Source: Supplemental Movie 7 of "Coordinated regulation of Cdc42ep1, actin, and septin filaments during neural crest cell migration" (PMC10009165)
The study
The authors use cranial neural crest explants from Xenopus laevis embryos, cultured on fibronectin-coated dishes, and reduce Septin7, Cdc42ep1 or both with morpholinos to test what these proteins do in cell migration and in the actin cytoskeleton.

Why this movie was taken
It is the control for three matching movies of knockdown cells (Septin7, Cdc42ep1, and a partial knockdown of both). The single grey channel shows actin filaments in living cells; the marker is probably GFP-Utrophin, which the paper uses for live actin imaging, but the caption does not name it. Spinning disc confocal, one panel, one frame every 2 min for 1 h; the printed clock runs from 0 to 60 min. Scale bar 20 µm.

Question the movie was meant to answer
How are actin filaments arranged in a control neural crest cell, and how do they, the cell's outline and its position change over an hour?

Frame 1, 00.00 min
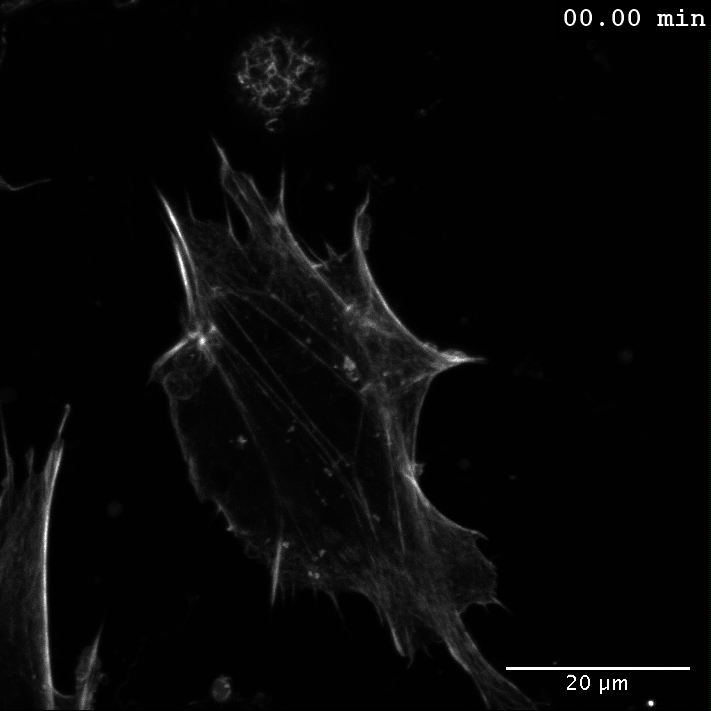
Cranial neural crest cells migrate by coupling actin assembly at protruding edges to myosin-driven contraction of actin bundles, anchored to fibronectin through integrin adhesions. In other cells, septin filaments associate with and stabilise some of these bundles, and Cdc42ep1, a Cdc42 effector, binds septins and helps place them. This control cell, presumably with both proteins intact, sets the baseline for the knockdowns. Only actin is labelled, so septins, myosin and adhesions must be inferred.

The cell is well spread and elongated, at least 70 µm long because its narrow end runs out of view, and appears to be under tension. Thin, straight stress fibres cross its body obliquely, several fanning out from a bright node on one flank, probably an anchorage or a point where contractile bundles converge. Rounded structures with thin actin outlines sit just below the node and could be blebs, macropinosomes or folds. Thicker bundles line the concave margins between pointed corners, as expected where contractile arcs pull between adhesions. A finer actin meshwork fills both ends, while the central region between fibres is actin-poor, apart from small puncta of unknown nature.

Spikes project from the upper end, and the narrow extension leaves the opposite end. Either could be protruding or retracting, so one frame cannot give the direction of travel. Nearby, a neighbour carries a strong edge bundle, and a round body shows a net-like actin cortex, perhaps a rounded cell.

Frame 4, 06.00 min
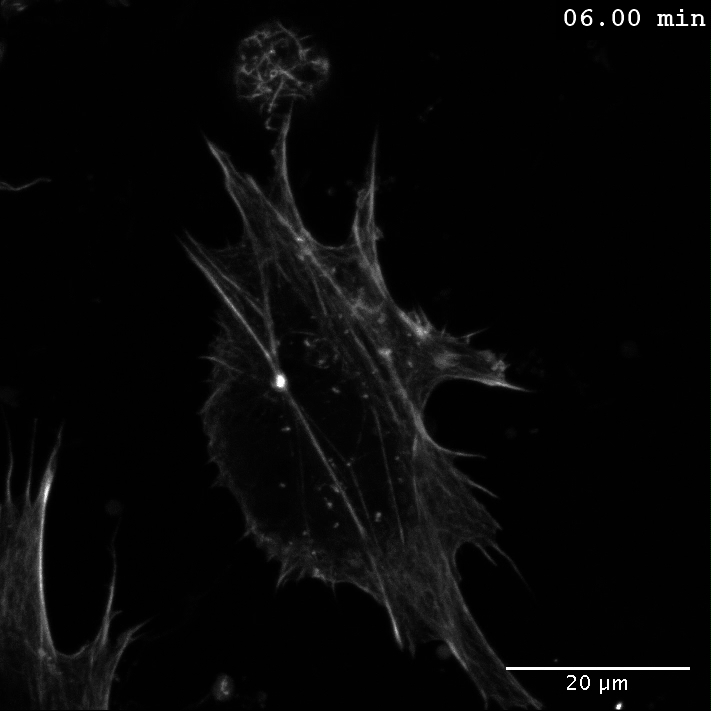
The cell is drawing in along one flank while it protrudes on the others. The bright actin node has moved about 9 µm inward, most of it in the last two minutes. As it moved, the bundle tying it to the flank corner disappeared, the node became compact and brighter, and several fanning fibres gave way to one main straight cable running through it. Myosin pulling actin together after a side attachment failed would probably explain this, so my earlier anchorage reading is weaker: the node is a mobile convergence point. The rounded structure below it persists to 4 min and is gone by 6 min. The flank margin has drawn in by about 4 µm and rounded into a convex, finely spiked edge.

On the opposite flank, the pointed corner has widened into a spiky protrusion reaching 5 to 6 µm further, and two upper spikes have lengthened by about 7 µm, so new actin assembly is likely there. One of these spikes reaches the edge of the round body by 4 min and then stops lengthening; contact might halt it, but the two could lie at different heights. Near the narrow lower extension, the margin has pulled back locally, leaving thin spikes that may be retraction fibres. The cell has shifted sideways, but no single leading edge is established.

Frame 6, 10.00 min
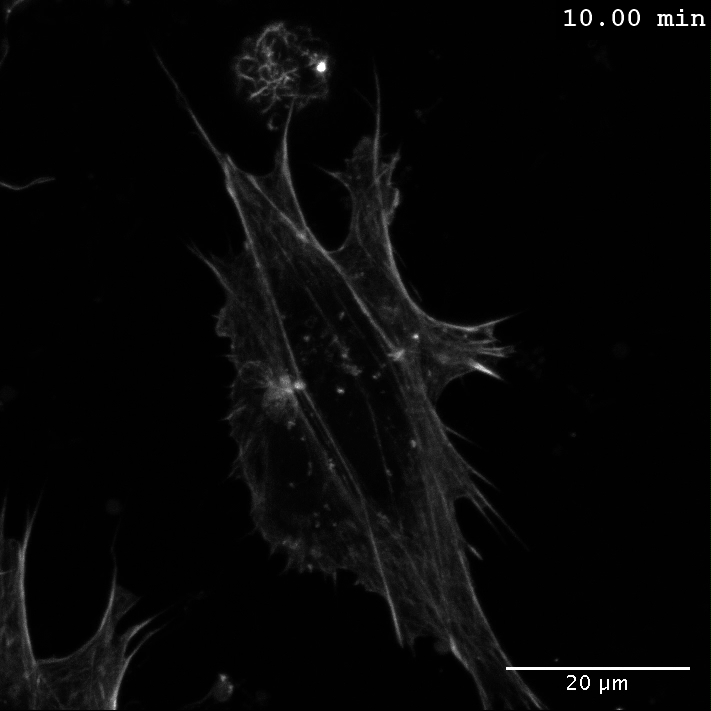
The cell is realigning its cables along its long axis, which probably shifts where tension is carried. The compact node loses its bright bundle to the nearby flank corner by 8 min, and by 10 min a straight cable runs through it from an upper corner toward the lower end. The flank has meanwhile drawn in another 1 to 3 µm. The node has moved only about 2 µm and dimmed, so its compaction was transient, and the release of that bundle may have let the load be redistributed.

Beside the node, two actin-rimmed rounded structures, 3 to 5 µm across, are present at 8 min, like those below it at the start, and give way to a diffuse actin patch by 10 min. These could be blebs regaining their cortex and retracting near a contractile site, although macropinosomes or membrane folds could look similar.

One upper spike extends steadily at nearly 3 µm/min, as a growing filopodium would, and its neighbour across the notch lengthens and broadens into a ruffled, side-spiked protrusion. The spike between them, which ends at the round body, does not lengthen. The side protrusion reorganises into parallel bundles without clear advance, so upward protrusion now looks stronger than sideways.

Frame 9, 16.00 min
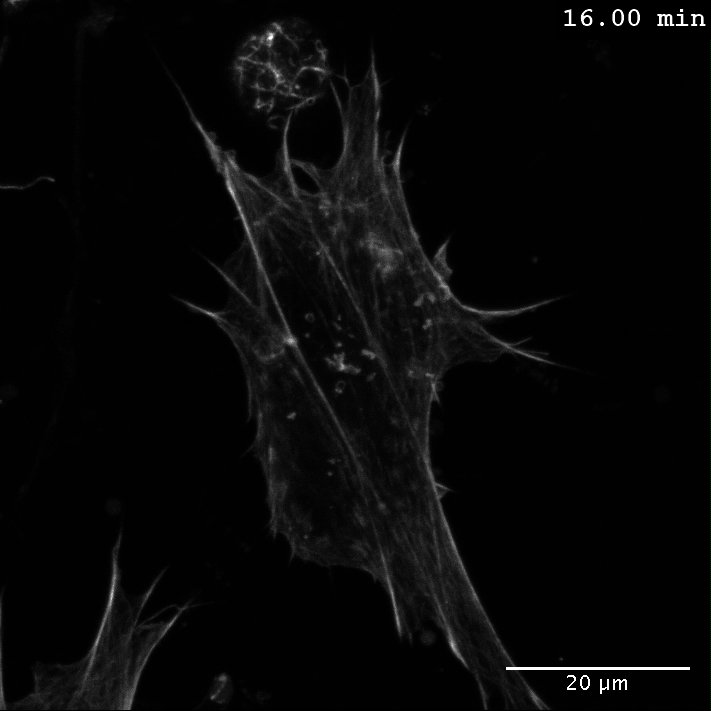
The cell is now polarising toward its upper end, where a lamella fills in behind the advancing spikes. The notch between two upper protrusions closes by 8 to 9 µm in six minutes, leaving a small gap. The cable that had lined it becomes internal and fades, as expected if branched actin assembly beyond the bundle takes over the margin. The side protrusion also advances, as two spikes 6 to 7 µm longer, so its earlier stall was temporary.

Meanwhile the margin below that protrusion loses most of its spikes and pulls in by about 4 µm, and the opposite flank flattens and sends out two spikes of its own, so protrusion is not confined to the upper end. The two nearer corners at the narrow lower end barely move, so adhesions probably still hold there. The node slides nearly 5 µm upward, brightening at 12 min and then dimming, while its long cable persists.

A bright focus at the side margin disperses into a diffuse patch, resembling the node's earlier patch. This makes ruffling or macropinocytosis as plausible as blebbing; small central actin rings could be coated vesicles.

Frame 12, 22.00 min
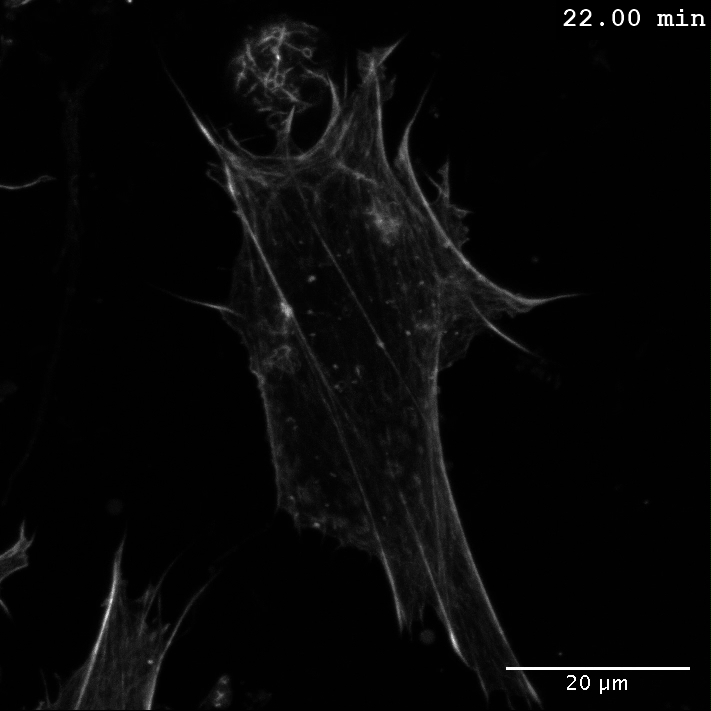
The cell is bounding its upper end with a curved actin bundle while its lower flank retracts, which fits net upward movement. The last gap between the upper protrusions fills with ruffled actin by 18 min. From 20 min a smooth, concave bundle spans that margin, possibly a myosin-loaded arc built from actin assembled there. The round body sits in this concavity, and a spike from the margin still ends at its edge, so the obstacle may also shape the curve. The tall protrusion broadens and ruffles without advancing, but a neighbouring spike lengthens by about 5 µm and a small ruffle spreads below it.

The side protrusion fills in around its upper spike as the lower one shortens. On the opposite flank one of the two spikes disappears and the lower margin withdraws about 4 µm, yet the tail's nearer corners barely move, so their adhesions probably hold.

The node slides another 3 µm upward along its persistent cable. Beside it, a ring about 4 µm wide at 18 min becomes a tangled patch, repeating the earlier sequence; bleb or macropinosome remains unresolved. The diffuse patch behind the upper lamella behaves differently: it stays bright throughout the interval, so it is probably a more stable actin assembly. A thin thread now spans from the neighbour toward the retracting flank, but contact is uncertain.

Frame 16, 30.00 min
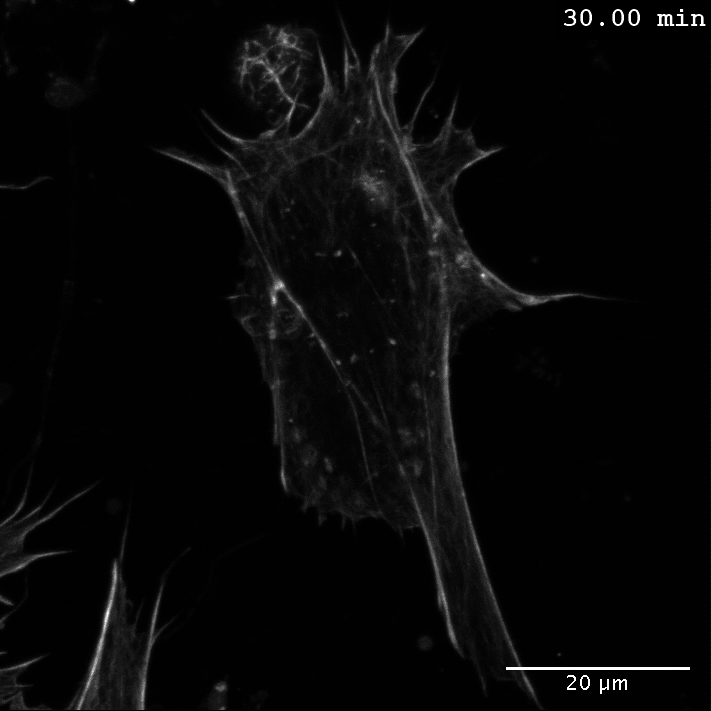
The cell has begun to free its rear. The inner tail corner creeps about 3 µm up to 28 min, then lets go by 30 min and its margin springs back roughly 10 µm, while the neighbouring tail bundle stays put. Such a jump suggests adhesion failure under load rather than gradual disassembly. The lower part of the long cable, which ended in this corner, is now bent and slack, supporting the idea that it carried tension. A finer branch, visible by 28 min, links the node to the remaining tail; by 30 min the upper cable leads straight into it, so the load was probably handed to the attached side. A bundle also begins to show along the flank below the node. A finer central cable fades to a fragment.

At the front, a lamella fills in between spikes beside the tall protrusion, turning another edge cable internal, and new spikes project on both sides of the upper end. The concave arc persists while shifting about 2 µm upward around the round body. The side protrusion loses its lower spike as its upper one extends about 5 µm, and the opposite flank's spike shortens. The node drifts about 3 µm further upward.

Rings reappear beside the node, still of unresolved origin. The neighbour's thread no longer reaches the flank, so no stable contact is evident.

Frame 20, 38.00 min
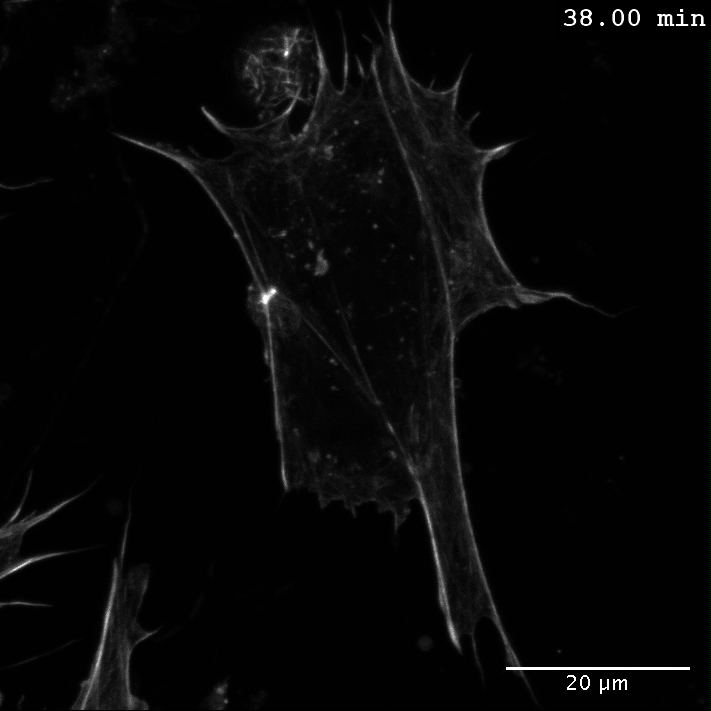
The cell is consolidating its actin into a few long cables while its upper side keeps spreading and its tail stays anchored. The cable from the tall protrusion first ends in a hairpin beside the side protrusion; by 36 min it forms one nearly continuous line with the bundle running into the tail. Realignment under myosin tension, or end-to-end joining, could explain this. Beyond it, a lamella fills the notches by about 3 to 6 µm, so the cable is now internal.

On the opposite flank, the bleb-like bulge outside the node recedes and the margin straightens onto the node, which brightens and shifts about 2 µm outward. Rounded outlines flank the node again at 38 min. A taut edge bundle now runs from there to the lower corner. The freed, slack cable end is gone by 32 min, whereas the diagonal from the node to the tail thins but stays straight. In other cells, stress fibres without tension are disassembled while loaded ones persist (PMC4714978), and the same may happen here.

Between the tail's corners, the margin pulls back about 6 µm after 34 min, leaving thin strands, probably retraction fibres. The inner corner hardly moves; the outer strand runs to the edge of view, so its anchor cannot be judged. The side spike bends near its tip, suggesting lower tension.

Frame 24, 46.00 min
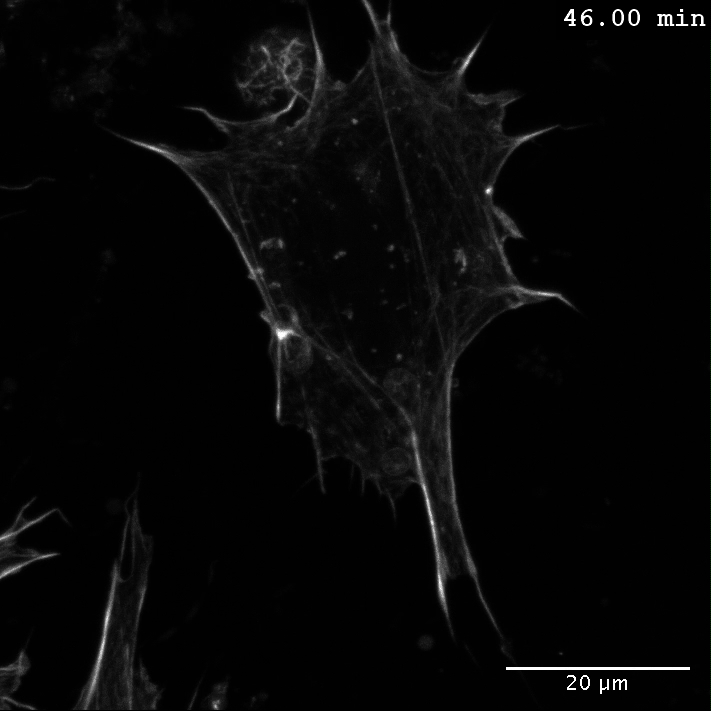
The cell is now pulling in its rear flank more quickly, through contraction and stepwise detachment. The outer tail strand shortens gradually, by about 4 to 6 µm over the interval. Between 40 and 42 min, the lower end of the taut flank bundle springs about 7 µm toward the node, as expected if an adhesion fails under load. The node slides steadily 4 to 5 µm toward the tail, reversing its earlier drift, so this bundle shortens from both ends, from 21 to 9 µm. The margin beside it withdraws, leaving thin spikes, probably retraction fibres. The tail's inner tip moves only about 2 µm, so it probably still anchors the rear. By 46 min one strand of the diagonal from the node ends freely, while another still reaches the tail.

Away from the tail, the central cable thins and bends where it meets the tail's outer edge bundle, below the side protrusion; it forks there by 46 min, but a thin strand still joins the two. Fine fibres spread through the lamella beside it, a spike lengthens about 5 µm, and ruffles appear on that flank by 44 to 46 min. A rounded actin outline stays beside the node for most of the interval, and two more lie beside the tail at both 44 and 46 min. Structures that last this long could be macropinosomes, or blebs that recur at the same sites.

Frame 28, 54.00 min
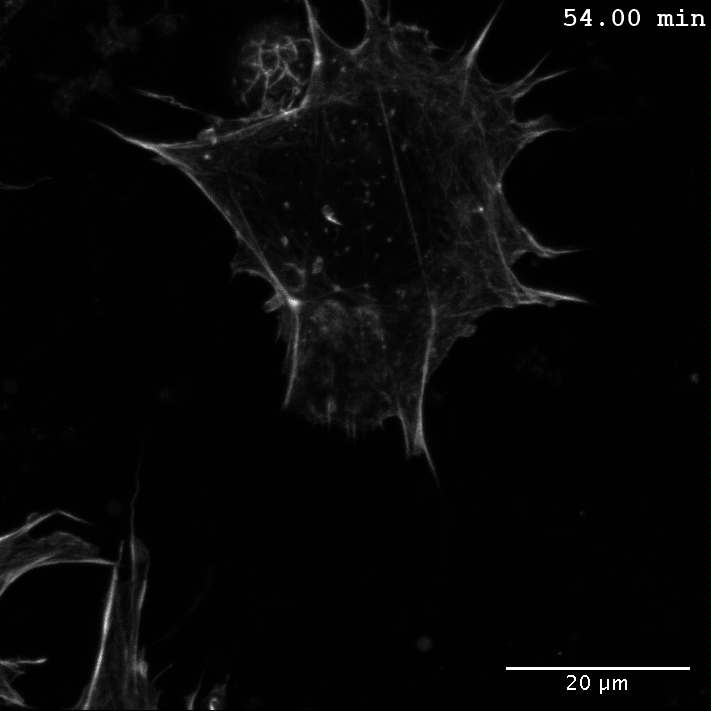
The cell has now freed its tail. The rear tip pulls in by 3 to 4 µm up to 48 min, then by about 12 µm before 52 min, fastest between 48 and 50 min, and nearly stops by 54 min. Thin threads trail behind, as expected of retraction fibres, so adhesions probably failed in succession and a shorter corner still holds.

The diagonal from the node loosens in steps: one strand ends freely at 48 min, but a fine strand still links the node to the top of the tail's inner bundle at 50 min. By 52 min the diagonal is gone and the inner bundle has faded. The diagonal may therefore have helped to pull, while the outer edge bundle, joined to the long central cable, is the other candidate. As the tail comes in, from 48 min, the node reverses and slides nearly 4 µm upward, and the flank bundle stops shortening. From 50 min a fine, beaded actin strand arcs from the node toward the central cable. The rear becomes a broad, spike-fringed margin.

At the upper end, the margin advances 3 to 5 µm beside the tall protrusions, and a ruffle above the side protrusion extends into a spike. The two rings beside the tail move about 3 µm with the retracting rear by 48 min. By 54 min the rings near the node have turned into meshworks and then diffuse patches, probably as actin coats assemble and disperse.

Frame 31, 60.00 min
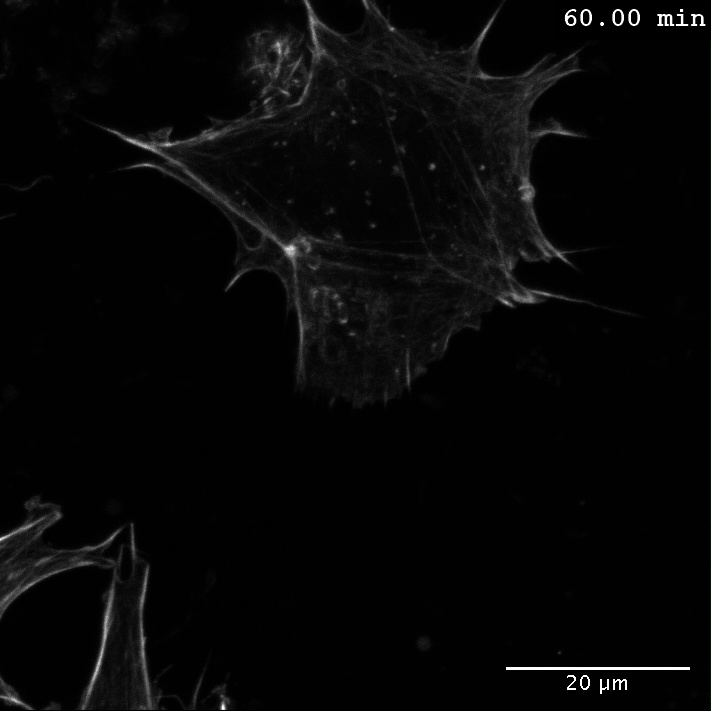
The cell releases its last tail corner and reroutes its cable network across the body. By 56 min that corner has drawn in about 5 µm. By 58 min its edge bundle has largely faded to a short remnant, probably because it lost its load: in other cells, stress fibres without tension are taken apart (PMC4714978). The node and the junction on the long central cable shift 3 to 4 µm upward by 56 min, then 2 to 3 µm more by 60 min. The flank bundle above the node shortens from roughly 22 to 18 µm while the one below lengthens by a similar amount, as expected if the upper bundle is winning a tug-of-war.

The single fine strand that arced from the node is joined by more transverse fibres from 56 min. By 60 min they link the node to the base of the side protrusion, where the central cable now bends instead of running into the tail. The lamella there fills in by about 3 µm, and its lower spike extends 5 to 6 µm.

Over the hour, this control cell cleared its rear stepwise while spreading elsewhere. The centre of its visible area moved about 24 µm toward the upper end, probably a minimum, because the tail starts out of view and the upper tips finish out of view.

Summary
A neural crest cell moves by extending actin-rich protrusions, pulling on contractile bundles anchored to fibronectin, and releasing rear adhesions; myosin and adhesions are inferred here. At 0 min this cell is elongated, with oblique fibres fanning from a flank node. By 6 min that flank has drawn in and the node has slid inward; by 10 min the fan has been replaced by a long cable through the node.

From 10 to 30 min the upper end advances: spikes extend, lamella fills between them, and former edge cables become internal. The rear then clears in steps. One tail corner springs back by 30 min and the cable it held goes slack, while a branch to the remaining tail stays straight. A flank bundle lets go between 40 and 42 min, the tail tip retracts mainly between 48 and 52 min, and the last corner follows by 56 min. As the tail bundles disappear, a fine strand (from 50 min) and then several transverse fibres (from 56 min) link the node to the side protrusion. By 60 min the cell is a broad polygon, so tension was probably rerouted, not lost.

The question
The movie answers clearly for actin arrangement and outline, and partly for position. Throughout, thick bundles line concave margins between pointed corners, a few straight cables cross an actin-poor centre, and finer meshwork and spikes occupy the periphery. The cables turn from oblique (0 min) to lengthwise (the main cable by 10 min, most fibres by 22 to 30 min) to partly transverse (60 min). The outline changes from at least 70 µm long and tailed (0 min; the tail leaves the view at first) to broad and many-cornered (60 min), while the visible spread area changes little. The tail end advances more than 30 µm, and the centre of the visible area moves about 24 µm toward the upper end, 11 µm of it after 36 min. This is probably a minimum, because the tail is out of view early and the upper tips late. One control cell cannot show what Septin7 or Cdc42ep1 contributes; that needs the knockdown movies and more cells.

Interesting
1. The actin node persists for the hour while sliding both ways, reversing toward the tail after about 34 min and back again from 48 min as the tail retracts. Actin rings lie beside it in many frames, including the first, and two near the tail last from 44 to 48 min and move with the rear. It may be a contractile hub where opposing bundles balance, with blebs or macropinosomes forming nearby. I am confident of the movement and unsure of the mechanism. Myosin light chain and paxillin imaging, laser cutting of single bundles, and faster imaging of dextran uptake with a membrane marker would test this.

2. A spike reaches the round, net-like body by 4 min and stops lengthening, and from 20 to 24 min the upper margin curves around that body, bordering it at 60 min, when it looks narrower. Contact with it, and not only internal tension, may shape this concave edge. Confidence is low because they could lie at different heights. Z-stacks, membrane labels and removing the body would help.

3. The base of the side protrusion stays nearly fixed from 30 to 60 min while the tail detaches. Adhesions may mature unequally, leaving this corner to receive the new transverse fibres. Confidence is moderate. Traction force microscopy with labelled paxillin could test it.

